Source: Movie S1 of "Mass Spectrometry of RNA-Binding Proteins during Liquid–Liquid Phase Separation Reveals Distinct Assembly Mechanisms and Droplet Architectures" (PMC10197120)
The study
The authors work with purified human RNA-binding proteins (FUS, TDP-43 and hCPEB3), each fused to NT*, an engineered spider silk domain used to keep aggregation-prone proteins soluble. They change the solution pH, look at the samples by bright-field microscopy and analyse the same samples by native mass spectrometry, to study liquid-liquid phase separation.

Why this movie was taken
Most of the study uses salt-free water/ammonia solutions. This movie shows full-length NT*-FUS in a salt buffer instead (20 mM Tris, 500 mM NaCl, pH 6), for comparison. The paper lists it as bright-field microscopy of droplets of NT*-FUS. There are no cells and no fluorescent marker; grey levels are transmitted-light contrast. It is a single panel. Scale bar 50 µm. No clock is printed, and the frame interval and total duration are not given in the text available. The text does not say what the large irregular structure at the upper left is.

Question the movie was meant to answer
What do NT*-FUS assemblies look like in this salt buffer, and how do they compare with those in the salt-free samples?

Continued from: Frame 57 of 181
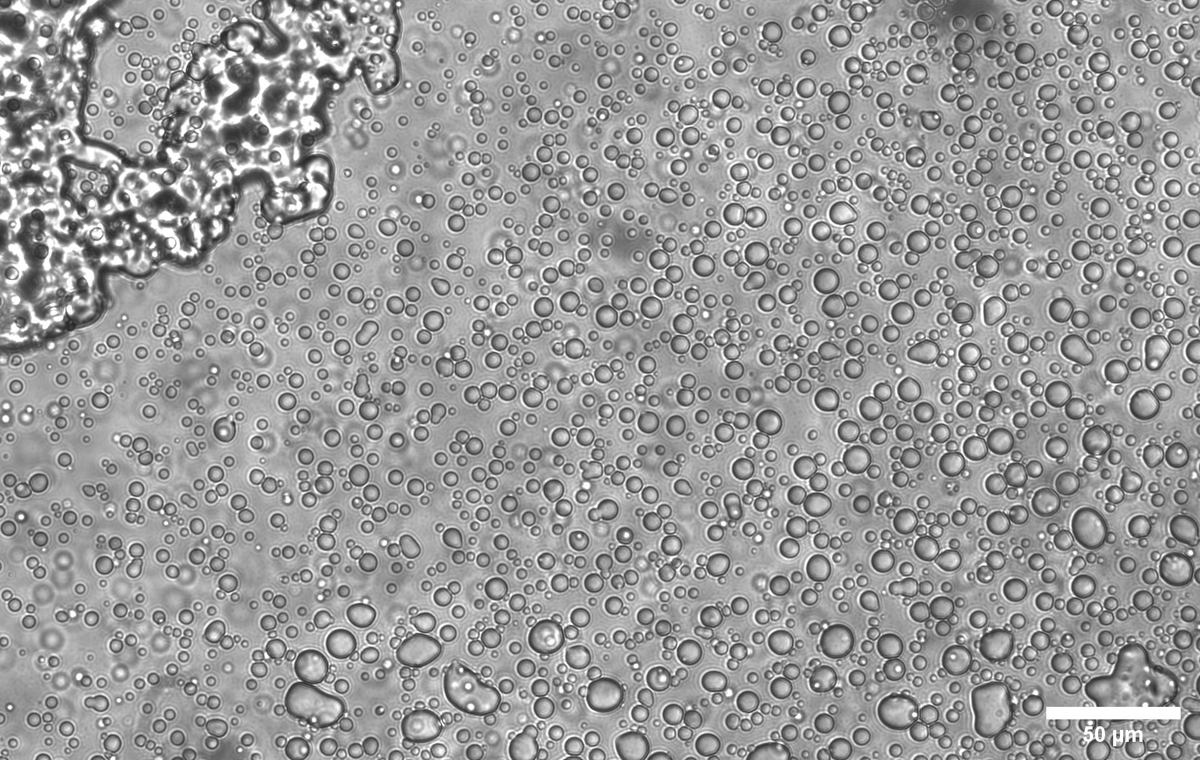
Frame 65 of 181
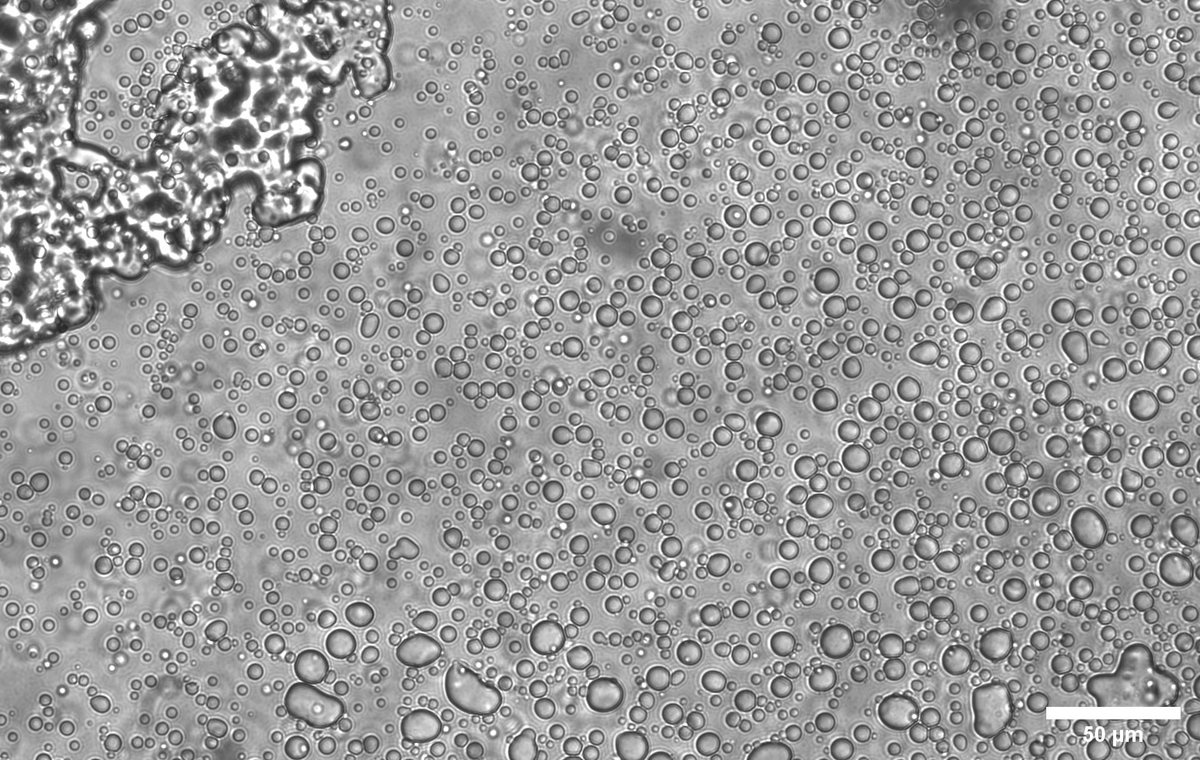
The waisted pair below the hook finishes the next stage of its fusion: its waist fills in first, leaving a straight-sided capsule, which then shortens into a plump oval that is still not round. The sequence supports viscous relaxation of one continuous NT*-FUS phase, with the last, gently curved stage slowest because little curvature difference remains to drive it.

Mid-sized bodies also continue to relax. Toward the far side of the field, an angular droplet becomes a smooth oval, and a lemon-shaped body with an attached bead loses the bead. New pear shapes, including one near the large bodies, suggest that merging still supplies irregular droplets.

The lobed body keeps its bright specks but its upper lobe has started to pull in, and the bean's tip and concave side have both moved toward a smoother shape. These bodies are therefore slow rather than rigid. The porous mass moves 3-4 µm further, unreshaped.

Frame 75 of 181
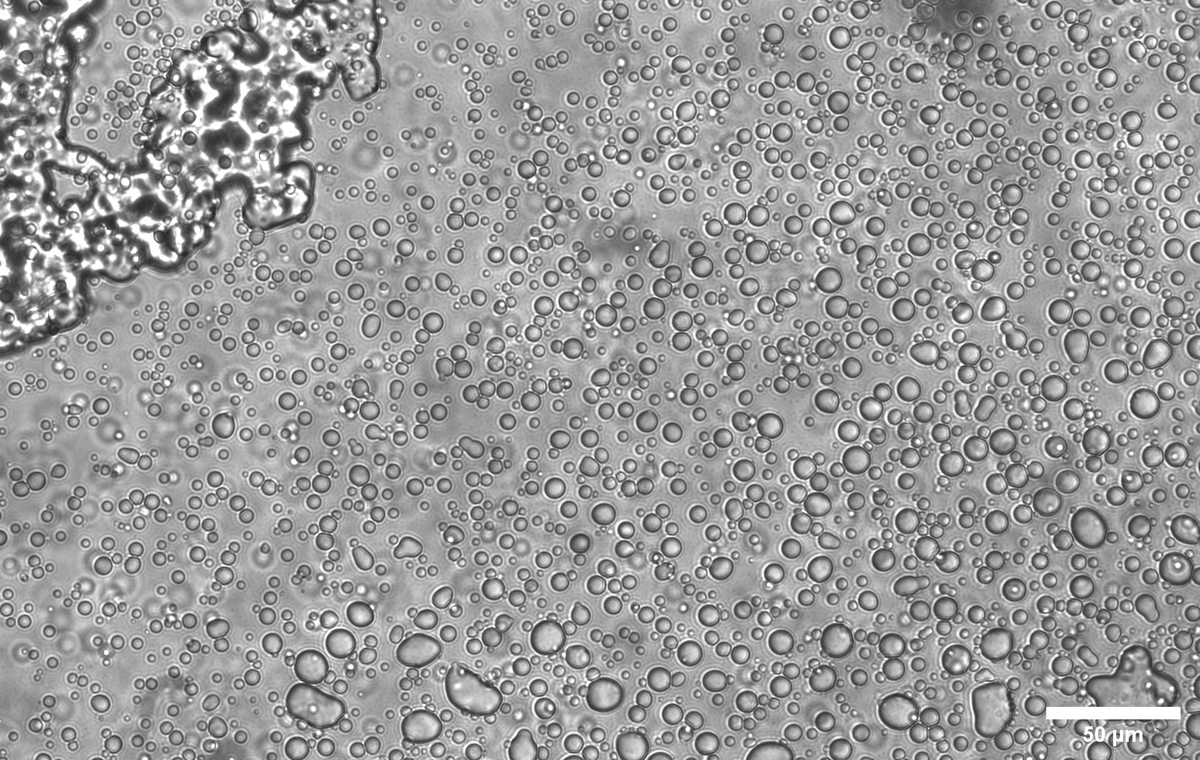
The NT*-FUS droplets keep adding fusions faster than the older ones finish rounding, so merging and relaxing bodies coexist: about a fifth of the droplets of measurable shape are now elongated, against about a tenth early on. In the open solution below the porous mass, a tight cluster of small droplets gives way to a capsule that stays elongated for several frames. Other capsules and pear shapes have appeared toward the middle and far side of the field. Meanwhile, a three-cornered droplet in the lower field has smoothed to an oval, and an elongated mid-sized body at the far side is plumper. The earlier fused pair below the hook has barely changed from its plump oval, as expected for the slow last stage of relaxation, though drag from the glass could add to this.

The lobed body's upper lobe pulls in by another half micrometre or so, and the specks within its outline persist, so they are carried by the body. The bean and block-shaped bodies change little. The porous mass moves 3-4 µm further and slides past fixed droplets at its hook without visibly absorbing them, which fits different planes or a non-fusing material.

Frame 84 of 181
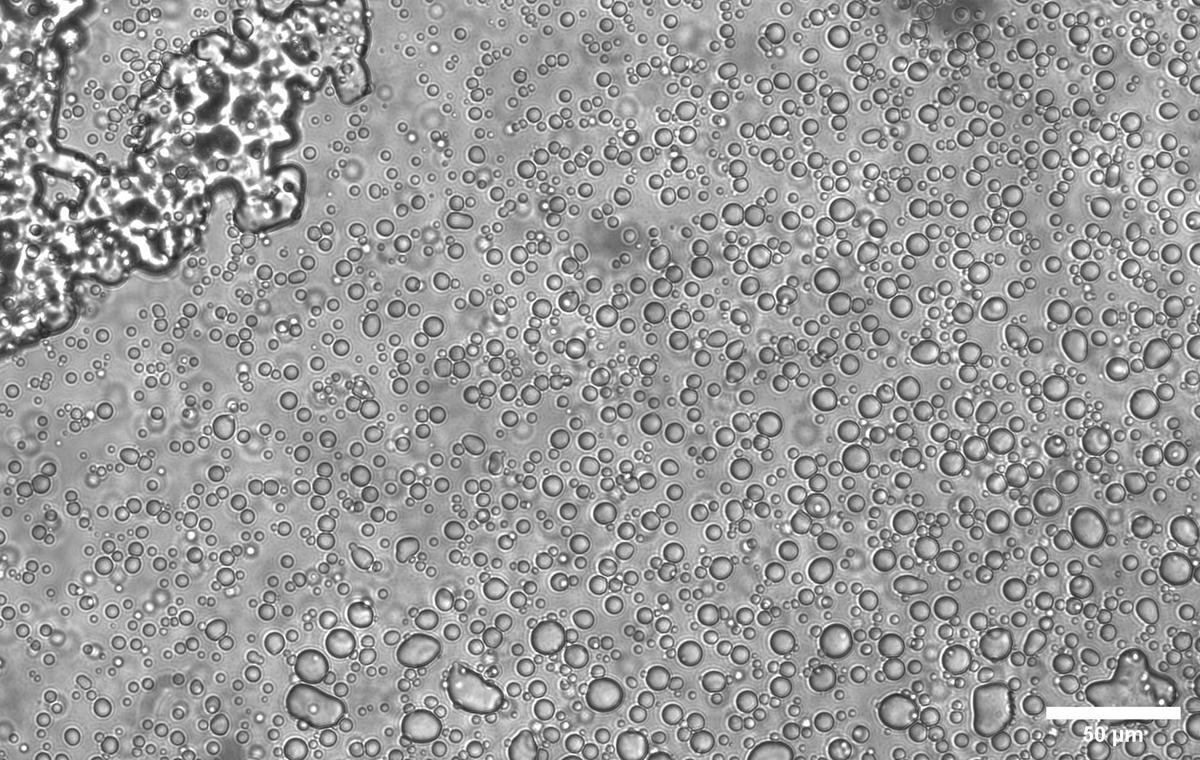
Small NT*-FUS droplets continue to merge and relax. Just outside the hook, closely spaced neighbours give way to a stout capsule, and a smaller pair below the hook also becomes one elongated body. Older capsules keep shortening: the one in the solution well below the mass and another toward mid-field are now plump ovals, and a waisted capsule beside the lobed body becomes a short oval, as expected if surface tension is still working against the viscosity of the protein network.

Contact alone still does not guarantee fusion. A loose raft of tiny droplets drifts in around attached ones below the hook and remains a cluster of separate droplets, probably because liquid films between them have not drained or because they lie at different heights.

The large bodies are relaxing as well. The lobed body's upper lobe pulls in by nearly 1 µm and the notch beside it becomes shallower, while the bean's concave side fills by about half a micrometre. The brightest specks stay with both bodies as they change shape. The porous mass slides about 4 µm further, and a droplet at its hook stays separate.

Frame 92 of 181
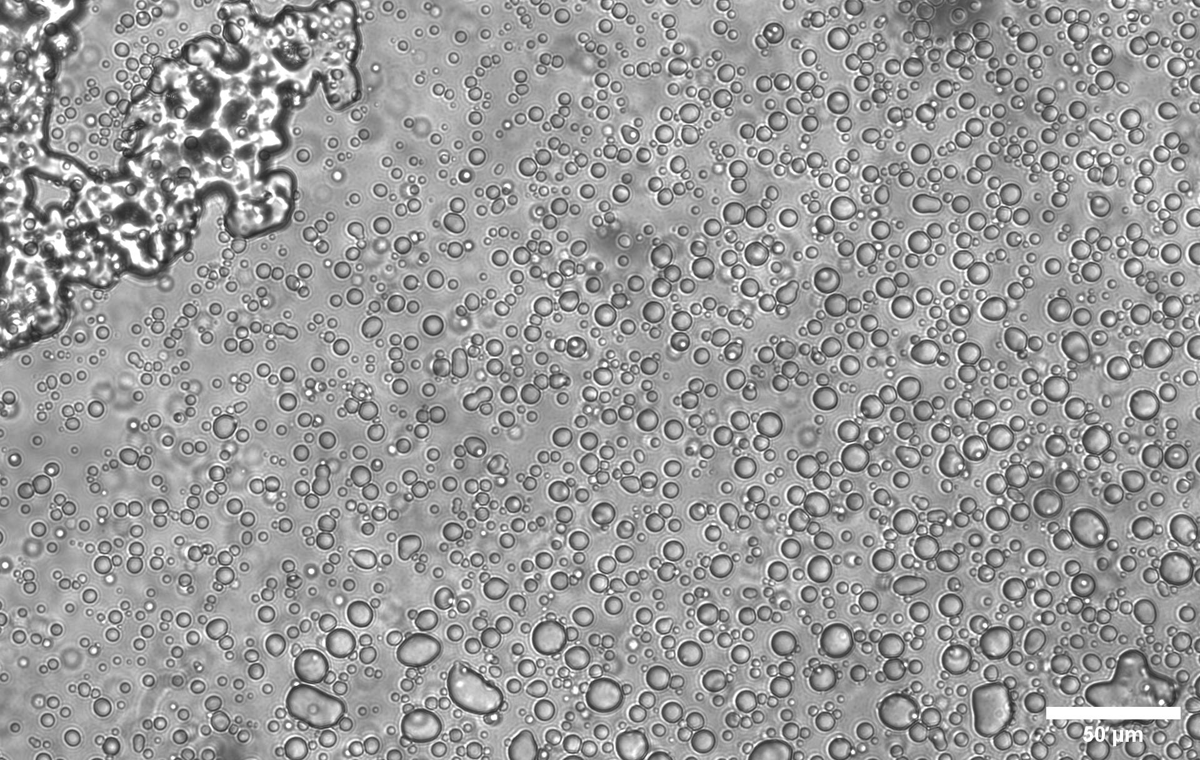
The NT*-FUS droplets pass through another round of fusion and relaxation. The stout capsule just outside the hook shortens steadily into a plump oval while staying in place, one of the clearest cases here of surface tension rounding a merged body. An older oval below the hook stays elongated and now lies at a slant. It may have taken in a small neighbour, which would reset its shape before it finished rounding.

New mergers continue elsewhere. Closely spaced droplets give way to an upright capsule in the solution toward mid-field, and another elongated body appears farther across the field. A pointed droplet above the large bodies has become a smoother oval.

The raft of tiny droplets thins without leaving an obvious large product, so drifting apart is as likely as absorption. The lobed body's upper lobe pulls in a little further, and the bean's concave side has nearly filled, so both creep toward compact shapes. The porous mass slides another 3-4 µm, unreshaped.

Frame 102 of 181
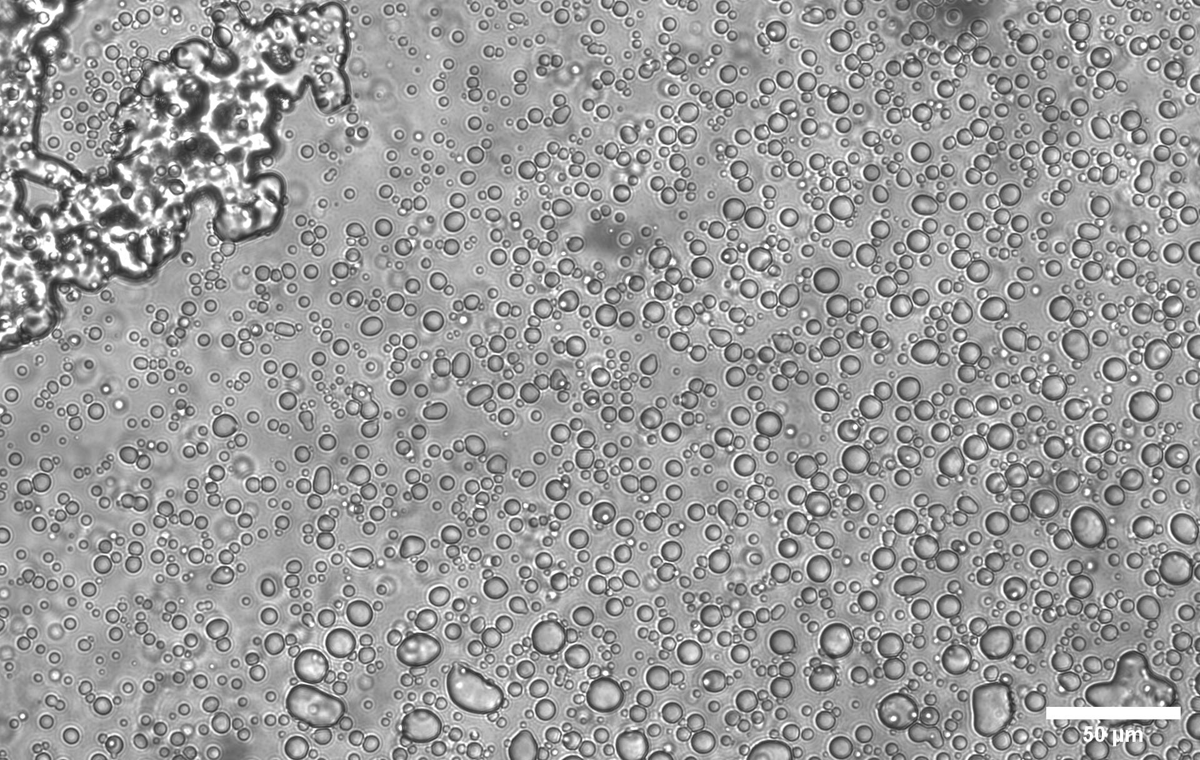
The small NT*-FUS droplets show two joinings that can be followed. Below the hook, neighbours in a short row become one straight-sided capsule within the first few frames, then shorten only slightly over the rest. Farther down, a waisted stack loses its constrictions and becomes an upright capsule, then a plumper oval. This again looks like quick neck filling followed by slow rounding, as expected for a viscous liquid.

Older products keep relaxing. The upright capsule toward mid-field is now a slanted oval, a bumpy body beside it has smoothed, and a capsule toward the far side is plumper. A new waisted body at the far side suggests that fusion continues. Freshly merged bodies now lose their elongation more slowly, frame for frame, than similar ones near the start, so the dense phase may be stiffening or glass contact increasing.

Specks appear over a different large body without reshaping it. The lobed body's upper lobe pulls in by about half a micrometre, the bean changes little, and the block-shaped body keeps its side notch. The porous mass slides about 4 µm past a fixed droplet at its hook without absorbing it.

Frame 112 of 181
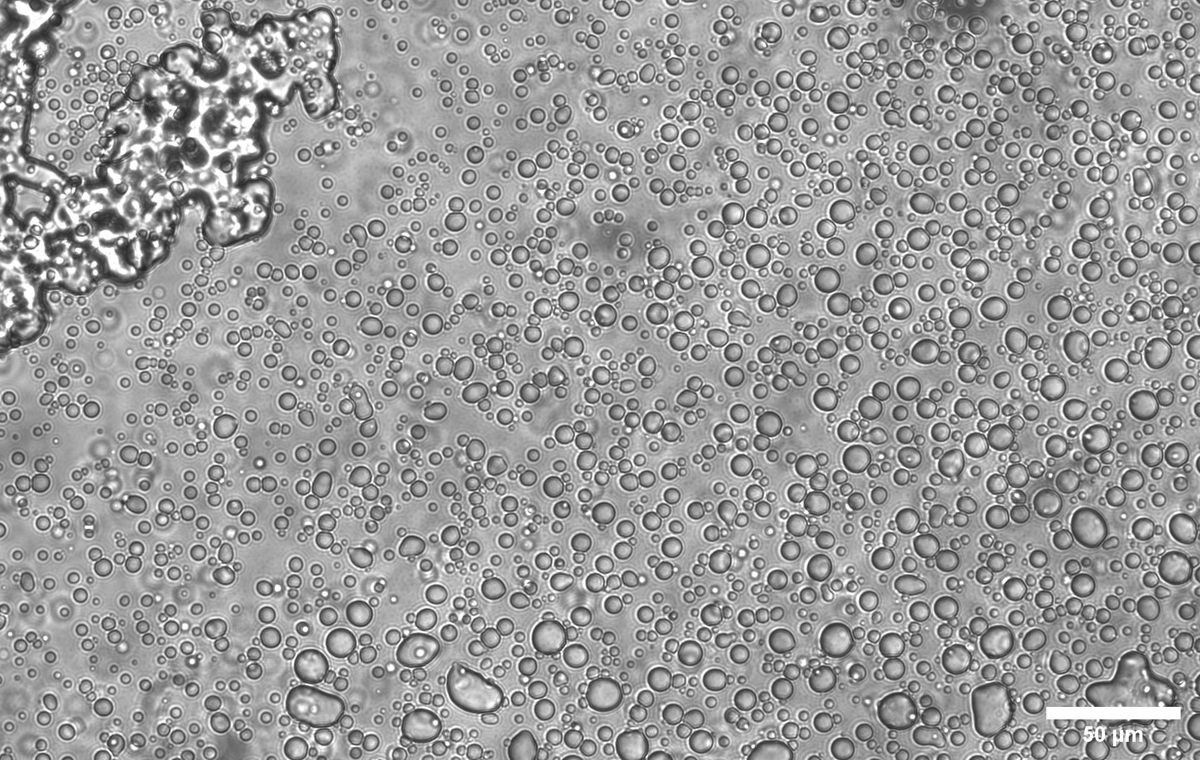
The NT*-FUS droplets keep relaxing, and a crowded cluster supplies a new merger. In the open solution below the hook, the cluster gives way within the first few frames to a long club-shaped body, which stays elongated to the end of the interval. Joining again outpaces rounding, and a body built from several droplets has further to relax than a simple pair.

Earlier products move on: the straight-sided capsule nearby has shortened to a slanted oval, and a small waisted droplet beside the new club smooths over. The waisted body at the far side has filled its neck, which supports reading it as a merger. A row of near-touching droplets nearby stays separate, so proximity still does not guarantee fusion.

The bean, block-shaped and lobed bodies change very little here, consistent with pinning, stiffer protein or the weak driving force left once notches are shallow. Fewer specks lie over their rounder neighbours, whether absorbed or drifted away. The porous mass slides 4-5 µm further, unreshaped; frame for frame it now moves about a quarter to a third more slowly than at the start.

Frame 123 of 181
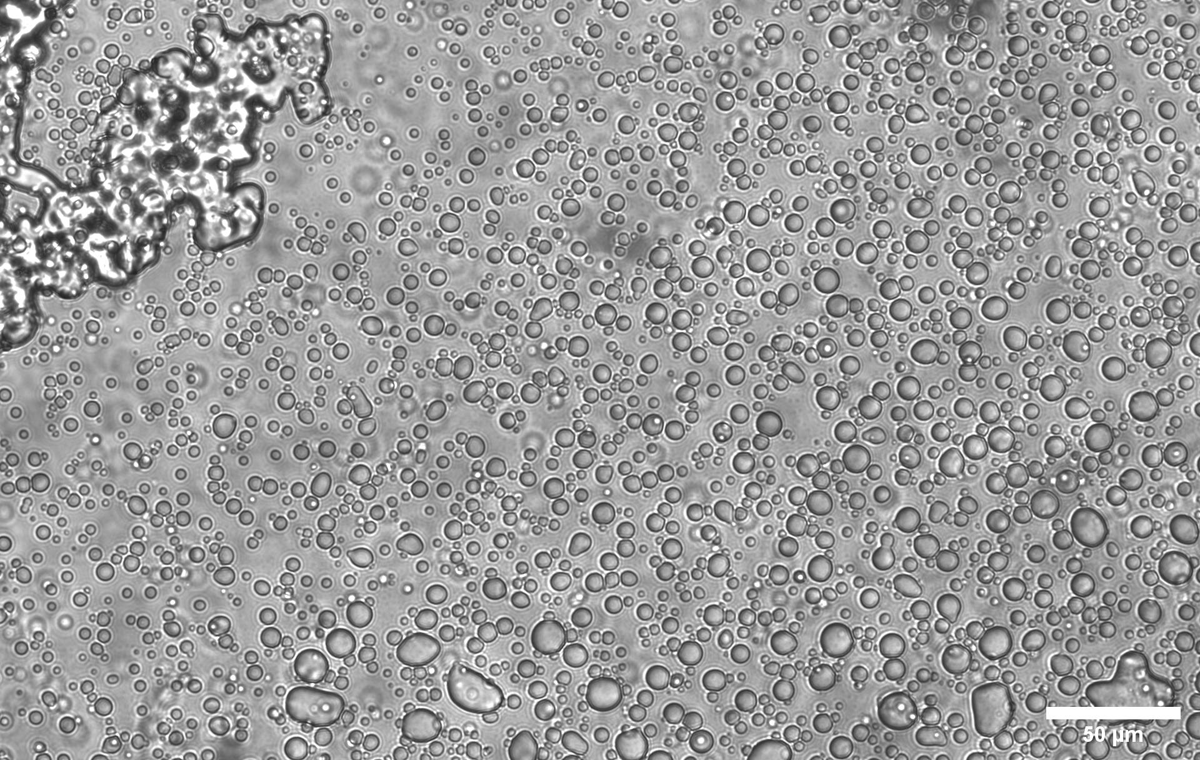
The small NT*-FUS droplets keep rounding, but the multi-droplet product lags. The long club-shaped body below the hook still has its bulged end and most of its length, although ovals between it and the porous mass are plumper and a bean-shaped droplet beside the mass has largely filled its notch. More material must flow to round a long body, and contact with the glass or stiffer protein could slow it further, so relaxation is not set by size alone.

New mergers are probably still supplying irregular shapes: a round droplet above the block-shaped body is now pear-shaped, and elongated bodies appear toward mid-field. Nearby, a former horizontal capsule has shortened into a slanted oval.

Specks clear from one large oval near the bean and appear over its round neighbour, without clearly reshaping either. The waisted body has by now lost most of its waist and the bean's concave side is nearly straight, while the block-shaped and lobed bodies hold their outlines. The porous mass drifts 3-4 µm further as a unit, leaving droplets near its lower lobe in place, which again argues against it fusing with them.

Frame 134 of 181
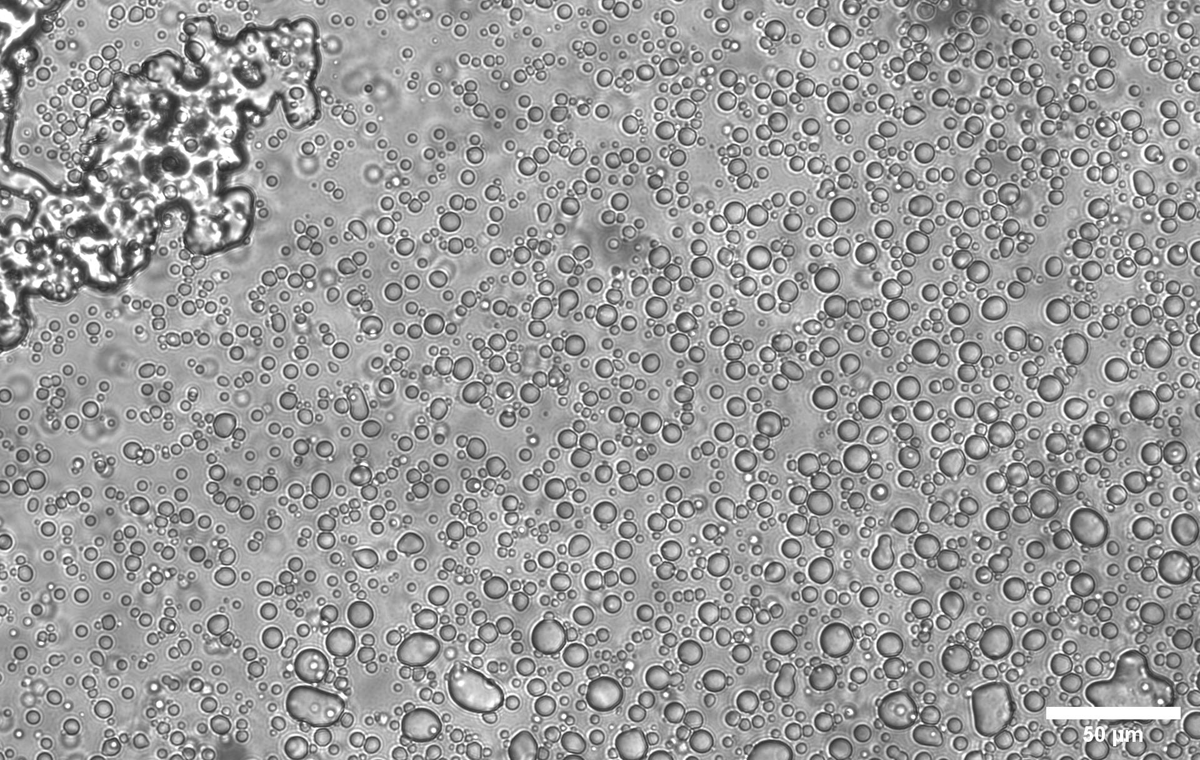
The NT*-FUS droplets keep joining, and two new waisted bodies look like mergers caught before the neck has filled. One stands upright in the lower part of the far field, where a droplet sat against smaller neighbours. The other lies between the large bodies along the lower field. Nearby, an oval has become a teardrop, probably by taking in a small neighbour. Older products keep relaxing: an irregular mid-sized body toward the far side is now a smooth oval, so surface tension is still moving protein within droplets of this size.

The multi-droplet club below the hook remains almost unchanged, which strengthens the case that glass contact or locally stiffer protein slows it. The block-shaped body keeps its corners and the lobed body its notches. A flat-sided body near the bean looks slightly more rounded, but specks over it make absorption, relaxation and overlap hard to separate.

The porous mass moves about 3-4 µm further, unreshaped.

